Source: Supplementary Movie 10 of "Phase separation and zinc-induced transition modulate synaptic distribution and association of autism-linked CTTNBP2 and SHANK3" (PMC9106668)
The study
CTTNBP2 is a neuron-specific, cytoskeleton-associated protein. The authors examine how it assembles into condensates, and how metal ions and autism-linked mutations affect it, in cell lines, in solution and in neurons.

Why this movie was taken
It belongs to a fluorescence recovery after photobleaching (FRAP) set comparing untreated, zinc-treated and copper-treated cells. Here a COS1 cell expresses wild-type CTTNBP2 tagged with GFP (green, showing where the protein is); 1 mM copper sulphate was added to the medium 30 min before bleaching. The methods describe 15 scans, a 5 ms pulse from a 488 nm laser on a small spot, then 385 single-plane confocal images 860 ms apart, at 37 °C. The file is one panel of 200 frames with no printed clock, so how its frames map to real time is unsure, as is which spot is bleached. Scale bar 10 µm.

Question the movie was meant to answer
After bleaching, does GFP-CTTNBP2 fluorescence return to the bleached condensate in the presence of copper, and how much and how fast?

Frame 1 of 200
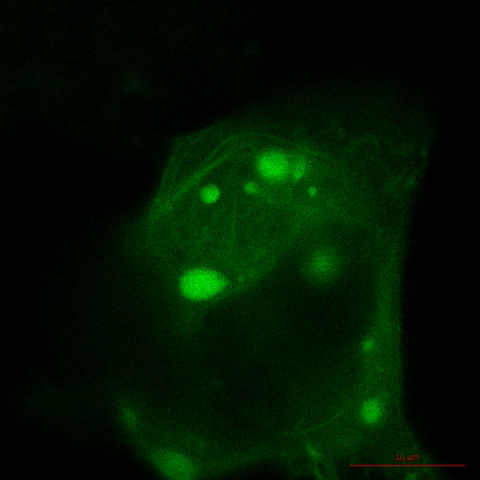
GFP-CTTNBP2 in this COS1 cell is split between dense condensates, a dilute cytoplasmic pool and a weakly decorated filament network. In neurons CTTNBP2 is a synaptic protein that associates with the cytoskeleton, binding cortactin and microtubules. COS1 cells are not neurons, so these condensates mainly show what the overexpressed protein does by self-assembly and with generic partners. The curved fibres near the cell edge are probably microtubule or actin bundles carrying some CTTNBP2; GFP alone cannot say which. The large dark area is probably the nucleus, which largely excludes the protein, and the blurred body over it is likely a condensate above or below the focal plane.

After about 30 min in copper, the condensates range from under 1 to about 4 µm. Most are rounded, as surface tension would make them, but the largest tapers along the edge of the dark area, perhaps held by the cytoskeleton or deformed by its surroundings. Two near the upper edge abut; whether they are fusing is unclear.

FRAP will test whether CTTNBP2 molecules exchange with their surroundings or are locked in a gel-like scaffold. No condensate has an obvious bleached hole, so this is probably the pre-bleach state, and a round shape alone does not prove fluidity.

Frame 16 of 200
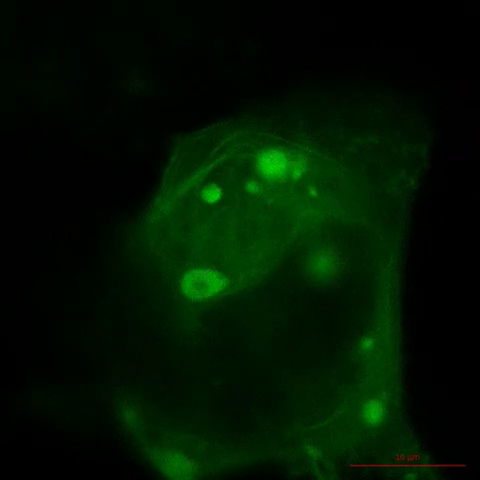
The bleach pulse has switched off GFP on CTTNBP2 molecules in the middle of the largest condensate, the tapered one beside the dark area. The protein itself is probably still there, only dark. Through frame 15 this condensate is evenly filled, brightest in its thick middle; in frame 16 it has a dim core about 1.5 µm across, at a little over half its former intensity, inside a brighter rim. Exactly 15 unbleached frames match the 15 scans before bleaching, so each movie frame is probably one scan, about 0.86 s.

The core is distinct, so bleached and fluorescent CTTNBP2 have not fully mixed inside the condensate in the first moment after the pulse. The rim has also lost about a fifth of its intensity, either from light spreading beyond the spot or from some very rapid mixing; this frame cannot separate them. Refilling from the rim would report internal mobility, whereas lasting recovery of the whole condensate would need exchange with the cytoplasm.

The other condensates keep their intensity, making them useful references, and the abutting pair has not merged.

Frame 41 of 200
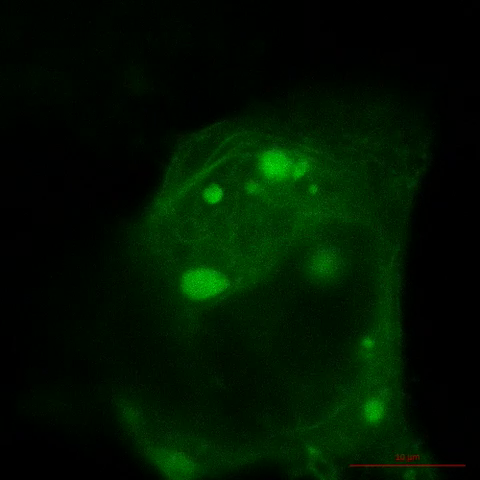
CTTNBP2 molecules move inside the tapered condensate and are refilling the bleached core, quickly at first and then more slowly. The core climbs from about 56% of its starting intensity at frame 16 to 73% at frame 24, about 7 s later if each frame is 0.86 s, and to 77% here, so about half of the lost signal has returned after 21 s. By eye the hole is hard to see after frame 24, partly because this condensate was brightest in its middle to begin with; compared with its own earlier pattern, the core is still about 10% behind the rest.

The fast part has a half-time near 2 s. If it were all diffusion into a spot 1.5 µm wide, CTTNBP2 would move at very roughly 0.05 µm²/s, far slower than free GFP in cytosol, as expected if weak bonds keep breaking and re-forming.

The whole condensate also brightens, from 71% to 82%, mostly within 7 s, and the rim does not darken to pay for it. Fluorescent protein from above and below the focal plane, the cytoplasm, or bleached GFP returning from a dark state, which happens within seconds in other cells (PMC4169462), could each contribute.

The condensate keeps its taper and the abutting pair stays separate, so outside constraints or slow, viscous relaxation probably hold their shapes.

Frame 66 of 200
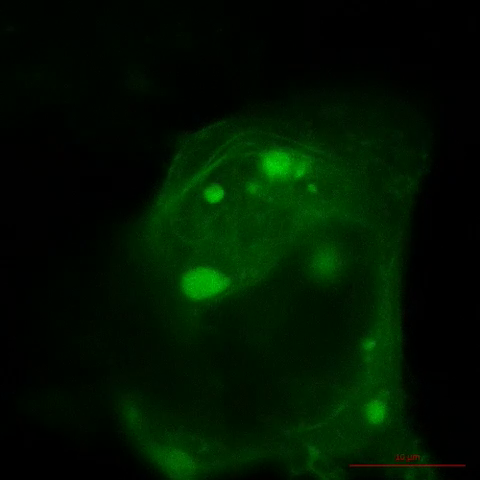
CTTNBP2 in the tapered condensate is still mixing, but slowly. Over these 25 frames, roughly 21 s at 0.86 s each, the core gains only about two points, to 79% of its starting intensity, and remains about 7% behind the rest of the condensate. The condensate looks evenly filled by eye, yet a slow fraction of molecules has not finished exchanging places. Its total stays near 82%, so net refilling from the dilute cytoplasmic pool is slight.

The taper persists and the abutting pair still has not merged, so molecules rearrange while whole-droplet shape barely relaxes. High viscosity, low surface tension or cytoskeletal contact could each explain this.

Around them the cell is still active: the decorated fibres arching over the pair shift slightly, and the condensate along the opposite cell edge moves about 0.2 µm. Such small steps fit passive jostling or cytoskeletal movement, and do not show directed transport. Near the small condensate at the dark area's far edge, a faint punctum comes and goes about 1.3–1.5 µm away (clearest near frames 52 and 63), probably as it crosses the focal plane.

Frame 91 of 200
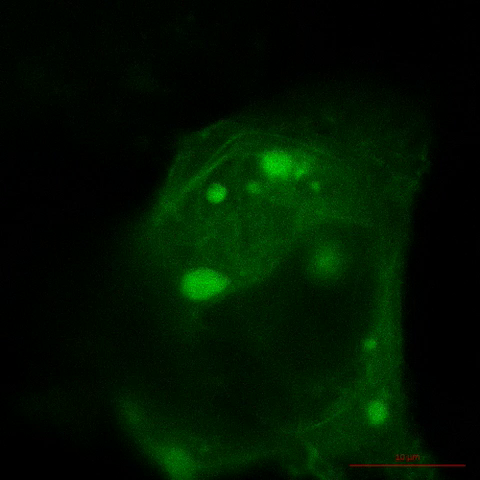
CTTNBP2 keeps levelling slowly inside the bleached condensate. The core rises about another two points, to roughly 81% of its starting intensity, while the condensate's total stays near 83%. The gain is therefore mainly redistribution within the condensate, with little net refilling from the cytoplasm. Scanning is not hiding much: the cytoplasm and the unbleached condensates change by only about 1% over these 25 frames.

The tapered condensate stays against the dark area with its tip unchanged. The main body of the abutting pair also holds its place, while the round condensate beside it and the smallest one nearby shift about 0.2 and 0.3 µm over roughly 21 s. Because neighbours move differently, this is not just stage drift; smaller condensates are probably less confined by the cytoskeleton. The pair's smaller partner changes outline, perhaps by deforming or tilting through focus, but does not merge.

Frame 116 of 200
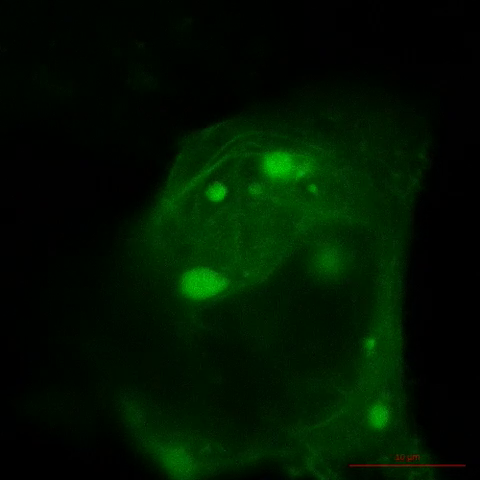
Bleached and fluorescent CTTNBP2 have now almost fully mixed inside the tapered condensate, about 86 s after the pulse if each frame is 0.86 s. The core is within about 2% of the rest when each is compared with its own starting intensity. The condensate as a whole stays near 82–83%, so its missing fluorescence has been shared out internally and little has been replaced from the cytoplasm. A few seconds of fast mixing followed by more than a minute of slow levelling suggests a mixture of loosely and more firmly bound molecules, although the condensate's depth and shape could also stretch the curve.

The taper persists even as its contents finish mixing. This makes outside constraint more plausible, probably from the nuclear edge or cytoskeleton, although slow viscous relaxation remains possible.

The smallest condensate near the pair and the one at the opposite cell edge shift about 0.3 and 0.4 µm, while the tapered condensate barely moves. The arching fibres also rearrange slightly, so cytoskeletal movement may be jostling them. The pair stays unmerged, and the slow dimming of the small condensate beneath it could reflect drift out of focus.

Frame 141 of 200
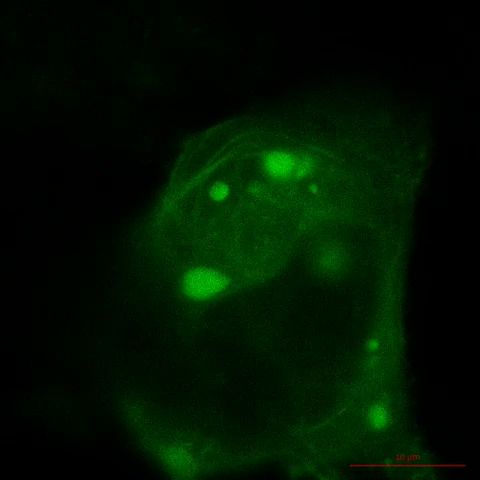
CTTNBP2 in the bleached condensate stays well mixed about 108 s after the pulse, at 0.86 s per frame. Core and surroundings now sit at about the same share of their starting intensity, 82–83%, and that share is not clearly rising. Scanning loss is small, with the cytoplasm steady, so slow net exchange rather than fading explains the plateau. The round condensate and the one at the opposite cell edge dim by a few percent while the pair's large member does not, which fits small focus changes.

The round condensate, the large member of the pair and the small one at the dark area's far edge drift 0.15–0.2 µm in roughly the same direction, and the tapered condensate about 0.1 µm, while the one at the opposite edge barely moves. This could be slow displacement of part of the cell. The decorated fibres stay in place over the pair.

The pair's smaller partner looks rounder but has not merged. Near the small condensate at the dark area's far edge, a faint punctum is visible 1.1–1.4 µm away from about frame 120 to 133, then fades. As it has come and gone here before, it is probably passing through focus; fission or dissolution cannot be established in one plane.

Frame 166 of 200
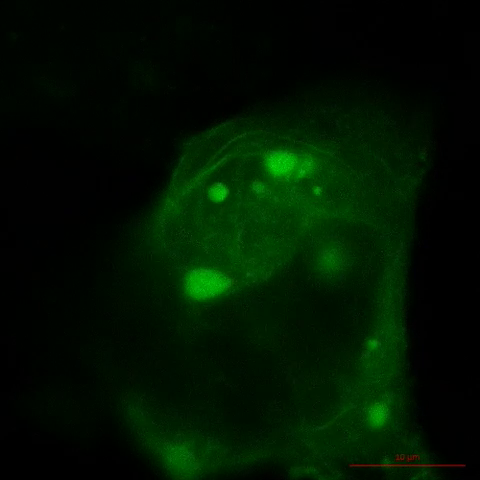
CTTNBP2 in the bleached condensate is still evenly mixed about 130 s after the pulse, at 0.86 s per frame. Its core has regained about 60% of the lost signal and the condensate as a whole stays near 84% of its starting intensity. Copper-exposed protein therefore keeps its internal mobility, while the cytoplasm replaces little of what was bleached.

The small condensate beneath the pair becomes brighter and sharper from about frame 158. This supports focus drift, rather than dissolution, as the cause of its earlier dimming.

The tapered condensate shifts about 0.15 µm and the smallest one about 0.35 µm, while the round one stays almost still, so the condensates do not move as one body. Local cytoskeletal pushing is more likely. A thin decorated fibre beyond the dark area flexes between a straighter and a wavier shape. Such bending suggests microtubules, but without a marker that remains a guess. Near frame 160 a faint punctum shows again by the small condensate at the dark area's far edge, now about 1.8 µm away. The pair stays unmerged and the taper persists.

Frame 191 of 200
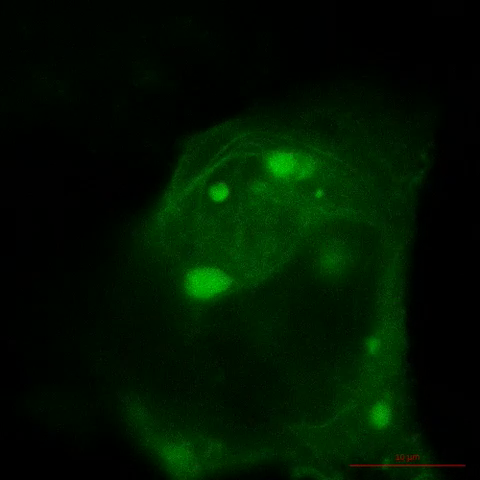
CTTNBP2 in the bleached condensate remains evenly mixed about 150 s after the pulse, at 0.86 s per frame. The core has regained a little over 60% of its lost signal, and the whole condensate is still about 16% below its starting intensity. In this copper-treated cell, then, the recovery is mostly a fast early gain followed by slow internal levelling, with little sustained refilling from the cytoplasm.

The small condensate near the dark area's far edge loses its round outline from about frame 183 and becomes slightly elongated. Local cytoskeletal pulling could stretch it, but tilting or a second body entering focus would look similar. The condensate beneath the pair fades and blurs again, which fits repeated movement through focus better than steady dissolution.

The smallest condensate shifts about 0.25 µm and the others 0.1–0.2 µm, consistent with continued local jostling. The pair's smaller partner has slowly dimmed and looks more evenly filled, which makes the notch beside it shallower. The notch itself has not brightened, so no bridge of protein has formed and fusion is not established. The taper also persists.

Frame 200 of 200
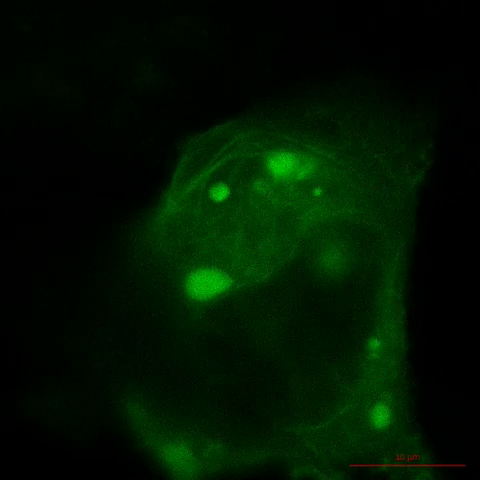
CTTNBP2 in the bleached condensate remains evenly mixed about 158 s after the pulse, at 0.86 s per frame. About 62% of the core's lost fluorescence has returned, more than half of that within 7 s. Copper has therefore not locked the protein in this condensate. The condensate as a whole ends about 16% below its starting intensity, while the cytoplasm and the larger unbleached condensates end only 1–4% lower, so scanning loss explains little of the deficit. The cytoplasmic pool has either exchanged slowly or been too small to replace the bleached molecules.

The small condensate near the dark area's far edge is now accompanied by a fainter punctum about 1 µm away, distinguishable from about frame 195. That makes simple stretching less likely as the cause of its elongation at frame 191. A neighbour entering focus is plausible, since a punctum has come and gone nearby several times (near frames 23, 52–63, 104–110, 120–133 and 160), but fission cannot be excluded in one plane.

The smallest condensate shifts only about 0.1 µm, the abutting pair keeps its notch, and the taper persists, so shape remains far slower to change than molecular position.

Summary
CTTNBP2 expressed in this COS1 cell gathers into dense condensates, alongside a dilute cytoplasmic pool and weakly decorated filaments. Weak, reversible bonds between molecules probably hold the condensates together. The bleach pulse, between frames 15 and 16, darkened GFP in the middle of the largest, tapered condensate beside the probable nucleus. The core, about 1.5 µm wide, fell to about 56% of its starting intensity. It refilled in two phases: to about 73% by frame 24, 7 s later if each frame is 0.86 s, then slowly to about 83% by frame 200. The hole is hard to see after frame 24, but the core became level with the rest only around frames 110–120, some 85 s after the pulse. The whole condensate rose from 71% to 80% within 7 s, then stayed near 82–84%.

Shape changed far less than molecular position. The taper persisted and the abutting pair kept a notch that never filled. Fibres flexed and condensates moved slightly, while small bodies faded and sharpened, probably by crossing the focal plane.

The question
Yes for this cell: in copper, GFP-CTTNBP2 fluorescence returns to the bleached core. About 38% of the loss is regained within 7 s, half within about 21 s and about 62% by the end, with half-times near 2 s and 50 s for the two phases. Most of this probably reports mixing inside the condensate, because the whole condensate ends about 16% below its starting intensity although scanning cost the cytoplasm and the larger unbleached condensates only 1–4%. Net exchange with the cytoplasm is therefore slow or limited by a small pool.

Against the companion movies, the copper cell resembles the untreated one (Movie 8), whose core regains about 55% and evens out. In the zinc cell (Movie 9) the hole is still there at frame 200, with only about 15% regained. So copper does not visibly lock the protein as zinc does. With one cell per treatment, a small effect of copper on rate or extent cannot be excluded.

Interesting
First, the taper and the unmerged pair persist although molecules mix. The tapered tip meets a faint line along the nuclear edge (frames 116 and 200), so the condensate may wet or be tethered to a structure there. The persistence is clear, the cause a guess: the tapered condensate moves less (about 0.5 µm net) than the pair and the round one (about 0.8 µm), but so do two small condensates, so its lag is weak evidence for anchoring. Nuclear-envelope and cytoskeletal markers, then depolymerising drugs, would test it.

Second, the whole condensate brightens within 7 s, and the zinc condensate does so too although its core hardly refills. Such a shared early rise is probably not all molecular movement; GFP can return from a dark state within seconds (PMC4169462). Part of the fast phase here may be this effect. Bleaching the entire condensate, or a fixed-cell control, would separate them.

Third, a punctum repeatedly appears 1–2 µm from the small condensate near the dark area's far edge (near frames 23, 52–63, 104–110, 120–133, 160 and from about 195). It could be budding, but a neighbour crossing focus is likelier. Fast three-dimensional imaging would decide.

